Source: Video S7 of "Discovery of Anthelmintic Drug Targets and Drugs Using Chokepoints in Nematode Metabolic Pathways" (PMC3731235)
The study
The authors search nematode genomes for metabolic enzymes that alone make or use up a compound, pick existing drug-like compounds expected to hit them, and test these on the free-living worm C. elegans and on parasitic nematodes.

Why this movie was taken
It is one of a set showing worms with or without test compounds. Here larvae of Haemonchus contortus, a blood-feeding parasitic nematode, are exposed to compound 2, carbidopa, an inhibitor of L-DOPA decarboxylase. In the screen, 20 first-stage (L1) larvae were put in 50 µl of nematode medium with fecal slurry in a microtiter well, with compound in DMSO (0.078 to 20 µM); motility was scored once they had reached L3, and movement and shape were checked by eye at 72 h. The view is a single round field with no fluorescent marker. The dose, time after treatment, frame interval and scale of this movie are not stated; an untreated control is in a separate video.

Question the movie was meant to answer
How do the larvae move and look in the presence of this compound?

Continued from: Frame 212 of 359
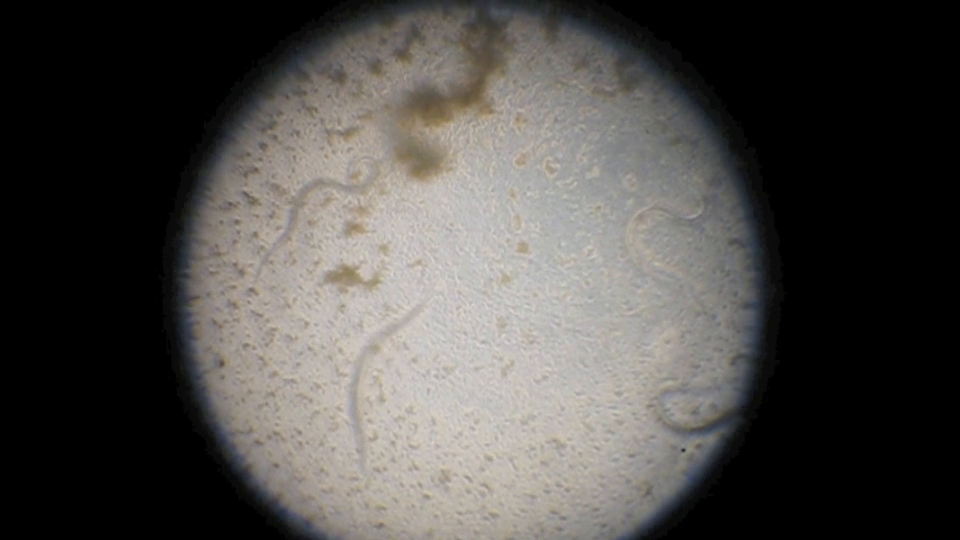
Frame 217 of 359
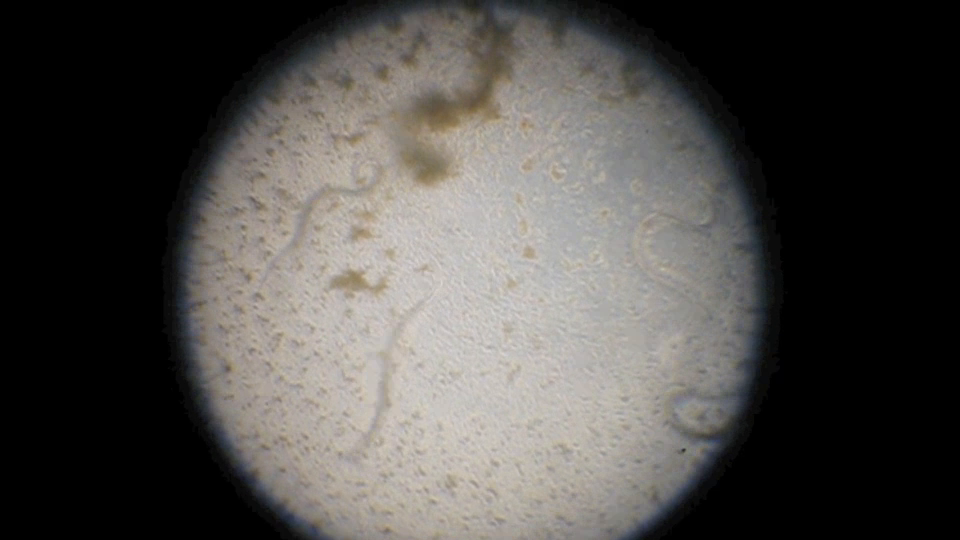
The free larva continues its undulation, moving from a C to an S over these five frames. Its lower tip turns back first, the lower half straightens, and mid-body then swings to the opposite side well beyond the shared drift. Meanwhile the older bend moves closer to the thin upper end and flattens. Muscle has therefore probably switched sides in the lower half while contraction on the first side is still leaving the upper half. Such a phase difference is what a travelling wave requires. This is only part of a cycle, so it fits either earlier tempo estimate.

The lower-edge larva draws its hairpin into a smaller, rounder loop, so it probably sustains or slightly deepens its one-sided contraction; no re-straightening is visible yet that would support a completed turn. The larva that left the clump holds its curled end, and the folded larva mostly follows the drift. These look like short pauses, since both have uncurled before, and they give no separate evidence of a carbidopa effect.

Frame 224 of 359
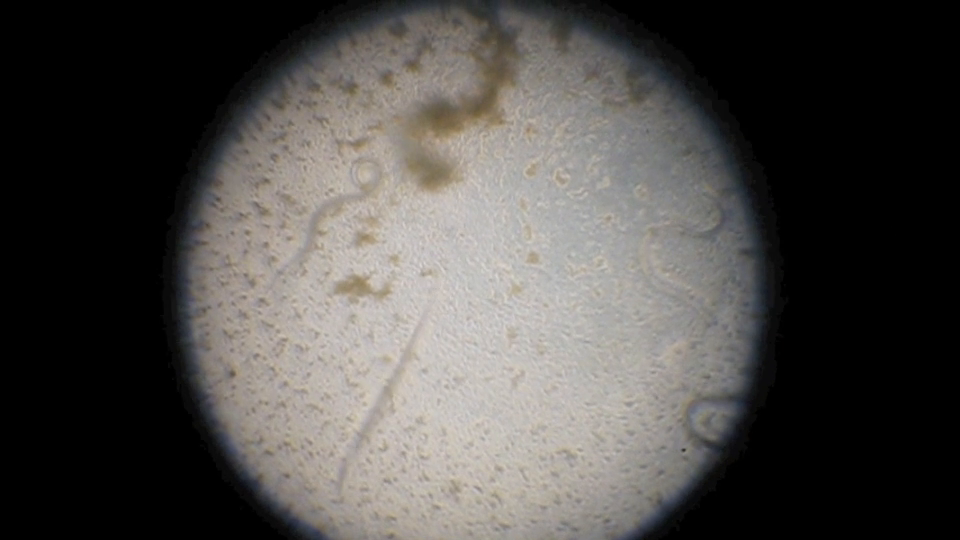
The free larva is releasing the bends of its S, so muscle on both sides is probably passing through a low-curvature phase between half-cycles. The opposite bend in the upper half flattens first, the lower half then swings down into line, and the body ends nearly straight, with only its lower tip turning slightly the other way. That turn probably starts the next half-cycle. The lower tip reaches farther while the upper tip stays near its particle, so much of the apparent advance is unfolding, with some of the tip's extra length coming into focus.

The larva that left the clump draws its curled end into a closed ring while its arch opens slightly. It was therefore still tightening this coil, not simply pausing as I suggested. One-sided contraction there coexists with relaxation farther back, which argues against whole-body rigidity. The lower-edge larva narrows its loop and pulls it toward the field's edge; the folded larva modestly reshapes its upper bend. Strong local coiling might reflect altered aminergic control by carbidopa, but could equally be normal exploration.

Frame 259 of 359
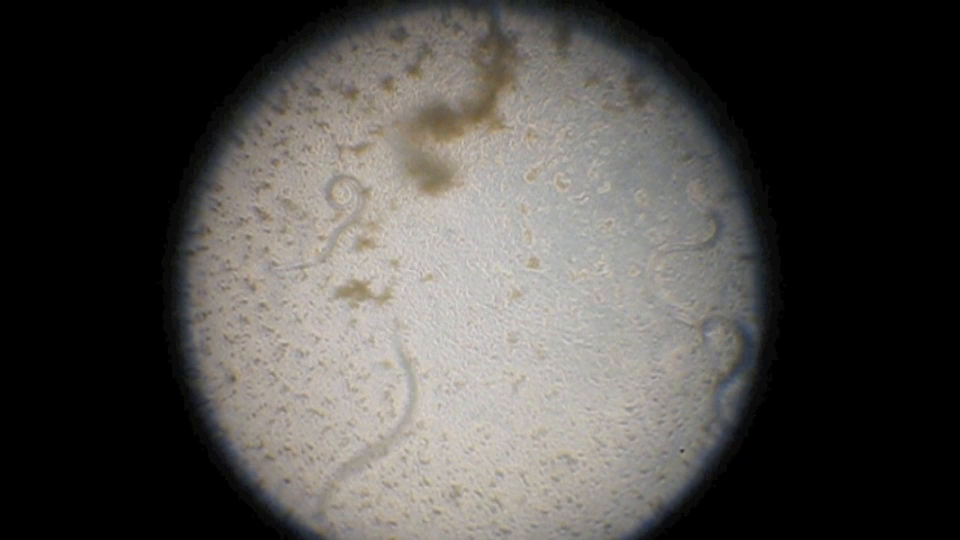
The free larva pauses its rhythm, then turns it into travel. It stays nearly straight for about 15 frames, roughly one whole cycle, so the half-cycle its tip seemed to be starting did not follow at once. Its lower half then sweeps out, reverses, and sweeps out again into a deep S, at about 15 frames per cycle. Meanwhile its thin upper tip leaves the particle it had stayed beside, and the whole body shifts toward the lower end by roughly a fifth of its length, far beyond the debris drift. Lasting anchoring is therefore excluded, although a temporary hold remains possible. Movement lower end first, thin end trailing, strengthens the head assignment.

The lower-edge larva probably opens its hairpin quickly near the rim, reaches along it toward the folded larva, then hooks its end again. This is the re-straightening I lacked earlier, and fits a reorienting turn, though part of the body is hidden.

The larva that left the clump winds its ring into a spiral while its trailing end, now needle-like and tail-like, bends and draws closer. The folded larva changes little. Intermittent rhythm, locomotion and reorientation are all possible here, but this does not show whether carbidopa alters their efficiency.

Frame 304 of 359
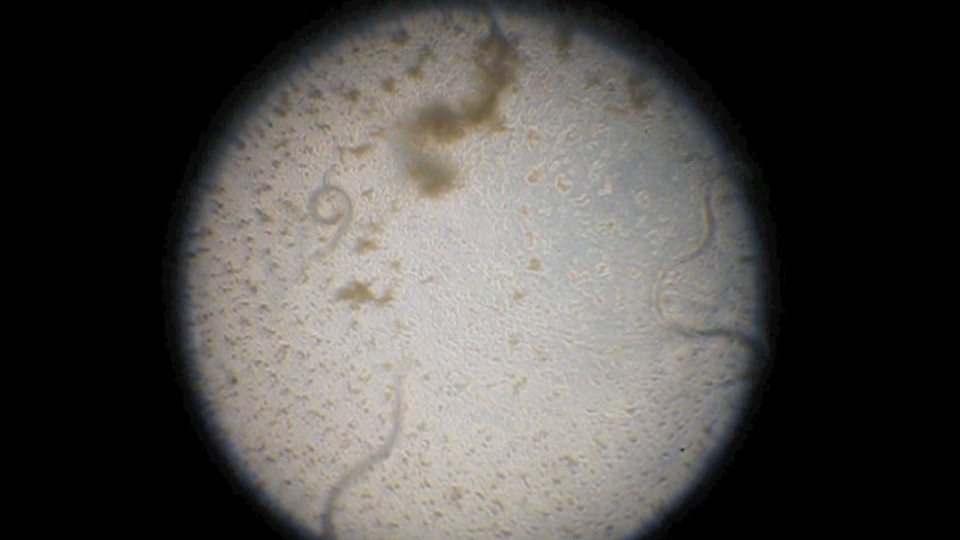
The free larva is now turning a regular undulation into small, repeated steps. It reverses from an S to a straighter or oppositely curved posture and back about every 14 to 15 frames, for three rounds, the same tempo as just before. Across these rounds its thin upper end shifts toward the leading lower end by about a tenth of the body length or slightly more, while debris barely drifts. Thrust is therefore probably accumulating over successive cycles, which strengthens the view that this is sustained swimming, head first, as the lower end leaves the field.

The lower-edge larva moves inward from the rim: its loop shifts into the folded larva's bend, then opens as its other part straightens behind. The two bodies then seem to lie side by side, perhaps guided by contact. The folded larva straightens its hooked upper end.

The spiralled larva stays tightly coiled, and from a little past midway through the interval a thin tip emerges beyond the ring, probably the inner end crossing its own body. An untreated larva in the control video also winds itself into a ring and holds it for about 60 frames, so prolonged coiling alone is not evidence of a carbidopa effect.

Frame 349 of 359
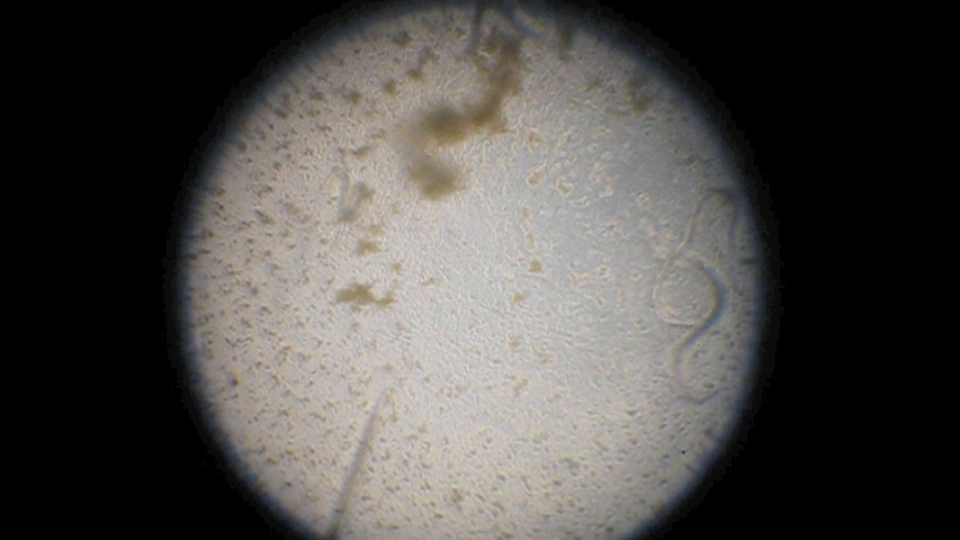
The spiralled larva is probably rolling its coil out of the focal plane while also beginning to unwind. Its ring narrows to an oval, then to a thick, dark stub, as stacked turns seen edge-on would look, before two arms separate and the thin end beyond the ring hooks over. Nematode body-wall muscle bends the body dorsoventrally, so in fluid a twist or roll can tip the whole bend upright. The prolonged coil is therefore probably not a fixed contraction, though how far it has opened is hard to see edge-on.

The free larva keeps its roughly 15-frame rhythm for two more rounds and slips farther out head first. About 14 frames before the end of this interval it then straightens and stops reversing, nearly a whole cycle without a new bend in its visible part. This is a second pause like the earlier straight one, though its head end is hidden.

At the side edge, a small out-of-focus ring forms and then fades, probably one larva's end curling and opening again, while the bodies form a larger loop and an S. A larva also reappears at the large clump. Coiling is probably reversible here, which argues against spastic paralysis but leaves carbidopa's effect on movement pattern unsettled.

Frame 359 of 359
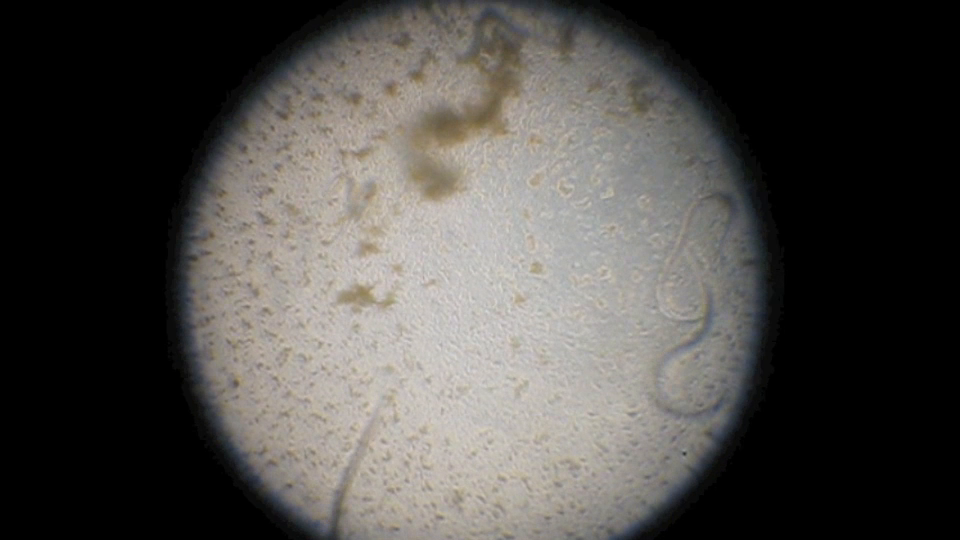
Motor output continues in several larvae to the end of the movie, most strongly at the side edge. There the lower S deepens gradually: its bend widens and shifts toward the lower end, that end turns up, and the large loop above narrows. Muscle on opposite sides is therefore probably still contracting in neighbouring segments, with the bend travelling along the body. The overlapping bodies prevent assigning every bend to one animal.

The free larva remains in its pause: its visible part gains only a shallow curve, does not reverse, and hardly travels, although the head end outside the field could still be bending. At the large clump, the larva's bent body moves into view late, showing activity there too. The formerly spiralled larva fades further from focus, so its uncoiling cannot be confirmed.

Across the movie, larvae bend, relax and sometimes travel without visible shrinkage or rupture. This excludes general paralysis here. Untreated larvae in the control video also hook, ring and relax, so nothing in these postures marks a clear drug effect; without dose, real time or matched filming, altered tempo or development cannot be judged.

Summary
Haemonchus larvae move by alternating contraction of dorsal and ventral body-wall muscle against a pressurised body, so motor circuit, muscle and turgor must work together. The freely lying larva was already bending by frame 9, passed a travelling wave by frame 45, and repeated whole cycles to about frame 222 while its thin, probably tail, tip stayed almost in place. Its cycle shortened from 19–23 frames to 15–17 between about frames 174 and 222. It paused nearly straight around frames 224–240, then cycled every 14–15 frames to about frame 330. During this time its tip left its place and it advanced in small steps, probably head first. It paused again from about frame 335.

Another larva left the fecal clump around frames 61–67, slid forward by frame 89, then coiled one end from frame 212, apparently starting to unwind before leaving focus near frame 349. Larvae near the side edge alternated pauses, coils and extensions, and were still bending at frame 359. No visible larva clearly shrank or ruptured.

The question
The movie answers this partly. In the presence of carbidopa, these larvae bend, relax and pass waves along smooth, tapered bodies; frames 45, 134 and 217 show this, and frames 67–89 and 240–304 show net travel. General paralysis and lasting whole-body contraction are therefore excluded for the larvae seen. The paper's untreated control video shows the same range of postures: larvae swing between hooks and straight forms, one winds into a ring and holds it for about 60 frames, and one cycles for the whole video with little travel. By contrast, the two larvae clearly seen in the compound 1 video lie straight and motionless throughout. Coils, pauses and poor travel here are thus not clear signs of carbidopa. One control larva repeats its posture about every 20 frames and another about every 45. The tempo here is not obviously slow beside these, but magnification and debris differ and the frame intervals are unknown. Dose, exposure time and larval stage are also unknown, so slowing, subtle changes in pattern or delayed development cannot be judged, and only about five animals are in view.

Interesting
First, the free larva cycled for over 100 frames with little travel, then advanced once its tip was displaced (frames 98–304). Its tail may have been lightly held. Faster cycling alone is an unlikely cause, because the rhythm had already quickened while the tip stayed in place; the deeper S-shaped waves after the pause may have improved thrust. I am confident of the change, but not of its cause. Timed tracking in clean and slurry medium, with tracer particles, would separate these.

Second, the larva that left the clump coiled one end tightly while its rear relaxed (frames 217–304). This could be local one-sided motor drive, exploration or altered aminergic control. The coil is clear, but a similar coil in an untreated larva makes a drug link only a weak guess. A dose series with blinded controls, amine measurements and dopamine or serotonin rescue would test it.

Third, the lower-edge larva reached the folded one and appeared to lie along it (frames 259–304). Touch may guide its path, but the overlap and rim make confidence low. Comparing paths beside live larvae, dead larvae and inert fibres would distinguish contact guidance from chance.

